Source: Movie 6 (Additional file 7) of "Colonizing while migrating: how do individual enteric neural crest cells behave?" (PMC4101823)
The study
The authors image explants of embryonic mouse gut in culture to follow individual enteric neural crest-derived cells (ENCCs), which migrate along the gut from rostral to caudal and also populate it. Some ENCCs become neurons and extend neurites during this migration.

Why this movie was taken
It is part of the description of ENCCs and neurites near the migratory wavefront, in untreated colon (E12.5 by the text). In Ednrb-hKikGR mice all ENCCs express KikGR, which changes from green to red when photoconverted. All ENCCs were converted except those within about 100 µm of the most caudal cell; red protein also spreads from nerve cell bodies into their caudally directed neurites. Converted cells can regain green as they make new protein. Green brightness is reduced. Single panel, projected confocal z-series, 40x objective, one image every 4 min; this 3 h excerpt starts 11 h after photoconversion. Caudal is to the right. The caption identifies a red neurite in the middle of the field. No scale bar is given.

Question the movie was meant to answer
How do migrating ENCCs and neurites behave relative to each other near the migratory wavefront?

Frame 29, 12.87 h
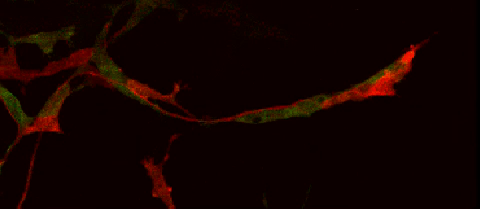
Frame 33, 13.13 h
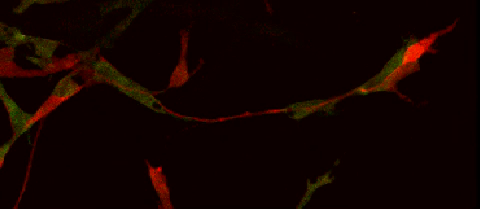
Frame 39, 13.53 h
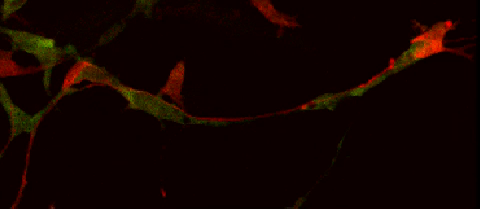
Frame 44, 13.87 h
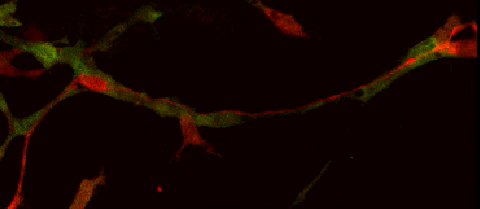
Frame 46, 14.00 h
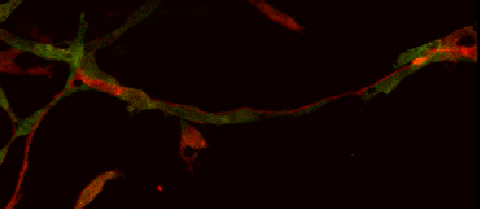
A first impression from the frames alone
Two ENCCs appear to nest inside one another in turn as they travel together. Seen: at 13.13-13.20 h a round mixed-label body is almost fully ringed by the strongly converted cell. By 13.40 h it has emerged ahead as an elongated cell. At 13.73-13.87 h the geometry is reversed, with a compact converted body bordered by weakly converted cytoplasm. In the projection the ringed disc contains less converted signal than its surround. If the converted cell simply lay above or below, its signal should add there, so it is probably displaced sideways into a cup or ring. Inference: this could be a deep embrace used for leapfrogging, or a brief cell-in-cell state with escape. A mixed-label cell plugging a gap in a split converted cell is simpler and also fits.

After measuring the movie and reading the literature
One migrating gut cell briefly half-cups the next
In one pair of nerve-precursor cells squeezing along the same strand of embryonic gut, the bright cell behind hugs about half of the outline of the cell in front for a single frame, with no sign of full enclosure, and the apparent later swap of roles is several cells meeting at a junction.

Only a projection is available, so the deciding test, separate z-planes, could not be run. Everything below rests on one pair of cells.

Two enteric neural crest cells move in file up a strand: a mixed-label cell in front, a strongly photoconverted one behind. Does the second swallow the first, and do they then swap roles?

There is a cup, but a modest one. As the follower closes up, low-green pixels around the leader reach 240 degrees at 13.20 h and 255 at 13.27 h with one setting. Repeating this with up to 24 settings gave medians of 247 and 195, with ranges of 120-270 and 105-270. When the rim must also be as bright as a converted cell body, the medians fall to 135 and 60. So the follower securely contacts about 135 degrees, peaking in one of 46 frames. The rest of the outline is dimmer and may belong to neurites or neighbours; thin red lines run along both flanks. The leader was ahead all along. A continuous path forward out of the cup is found in all settings from 13.27 h, but in none of nine at 13.13 h and four of nine at 13.20 h, so enclosure at the peak is unlikely rather than excluded.

Stacking in depth is a rival. Red in the leader stays at 45-63 throughout, with the follower at 110-129. Where a red cell crosses a green strand, red clearly exceeds its surroundings in only one frame, 13.80 h, but otherwise stays at the cell's own level once the cell body is crossing. A thick follower over the leader would therefore show; a thin sheet might not.

The reversal fails, 0 of 1 pair. The converted cell later has a green-rich border, but its sectors differ: the former leader caudally (green/red 0.56-0.71), a greener cell above (1.10-1.48 at f40-44), a thin dim rim below. Several strands meet here.

A similar partial surround occurs at another junction at about 11.3-11.6 h. The one testable other movie has none above 195 degrees; painted discs show that the scan detects mid-sized nests there but misses very small ones.

The source paper prints this movie as Fig 7D, with the two cells abutting and unmarked, and describes adhesive encounters, leapfrogging and changing neighbours. I found no cupping in the passages read. Wrapping between related cells is known elsewhere.

Conclusion: a brief, partial cup in a crowded strand. Adhesion and any active embrace remain inference.

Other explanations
Weights overlap, since (a) can accompany the main explanation.
(a) Dim red neurites, processes or neighbours form much of the rim. For: requiring follower brightness lowers f34 from 247 to 135 deg and f35 from 195 to 60; thin red lines on both flanks. Against: 120-300 deg at f34 is at 93-152. As a contributor about 60%; as the whole about 8%.
(b) Cells stacked in z. For: the crossing control adds clearly only at f43, and thin crossing parts are dim. Against: core red does not change during contact, follower twice as bright. About 7% as the whole.
(c) Transient cell-in-cell state with escape. For: exit not resolved at f33. Against: partial bright rim, mixed cell ahead before and after, exit resolved from f35. About 3%.
(d) Active reciprocal embrace for leapfrogging. Against: reciprocal nesting 0 of 1 pair; by eye the mixed cell stays caudal to the red one. About 3%.
(e) One cell with a red nucleus and greener cytoplasm, as in Movie 4. Against: red and mixed bodies abut as separate objects in f28-33. About 3%.

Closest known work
Nearest opened: PMC4101823 (source, in part): adhesive contacts, leapfrogging and neighbour exchange in the same cells. Left as new: only the shape of one contact, a half-cup in one pair. PMC6098834 (opened in part): in photoconverted zebrafish sox10:eos ganglia a cell wraps projections round a neuronal progenitor; similar look, but ensheathment described as lasting. PMC7688310 (opened in part): superficial cells wrap deeper ones in the lateral line primordium; another tissue. PMC4448751 (opened in part): avian enteric neurons surrounded by a multicellular precursor shell, explained by differential adhesion; not a brief two-cell cup. PMC4096386 (opened in part, commentary): rotating leadership; no contact shape. PMC9816111 (abstract only): entosis-like cell-in-cell in mutant mouse cortex.

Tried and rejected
My own first reading, a cup of 240-255 deg for two frames: threshold-dependent and largely dim rim at f35. A forward process visible throughout the cup: not resolved at f33. A crossing control that simply adds: true at f43 only. Reversal by the same two cells: sector colours differ. Scan for 225 deg or more also flagged f5, f7-10 and f24. Green body near the leading tip, f30-33: flanked, not flagged. Title and abstract searches showed no report of ENCC nesting.

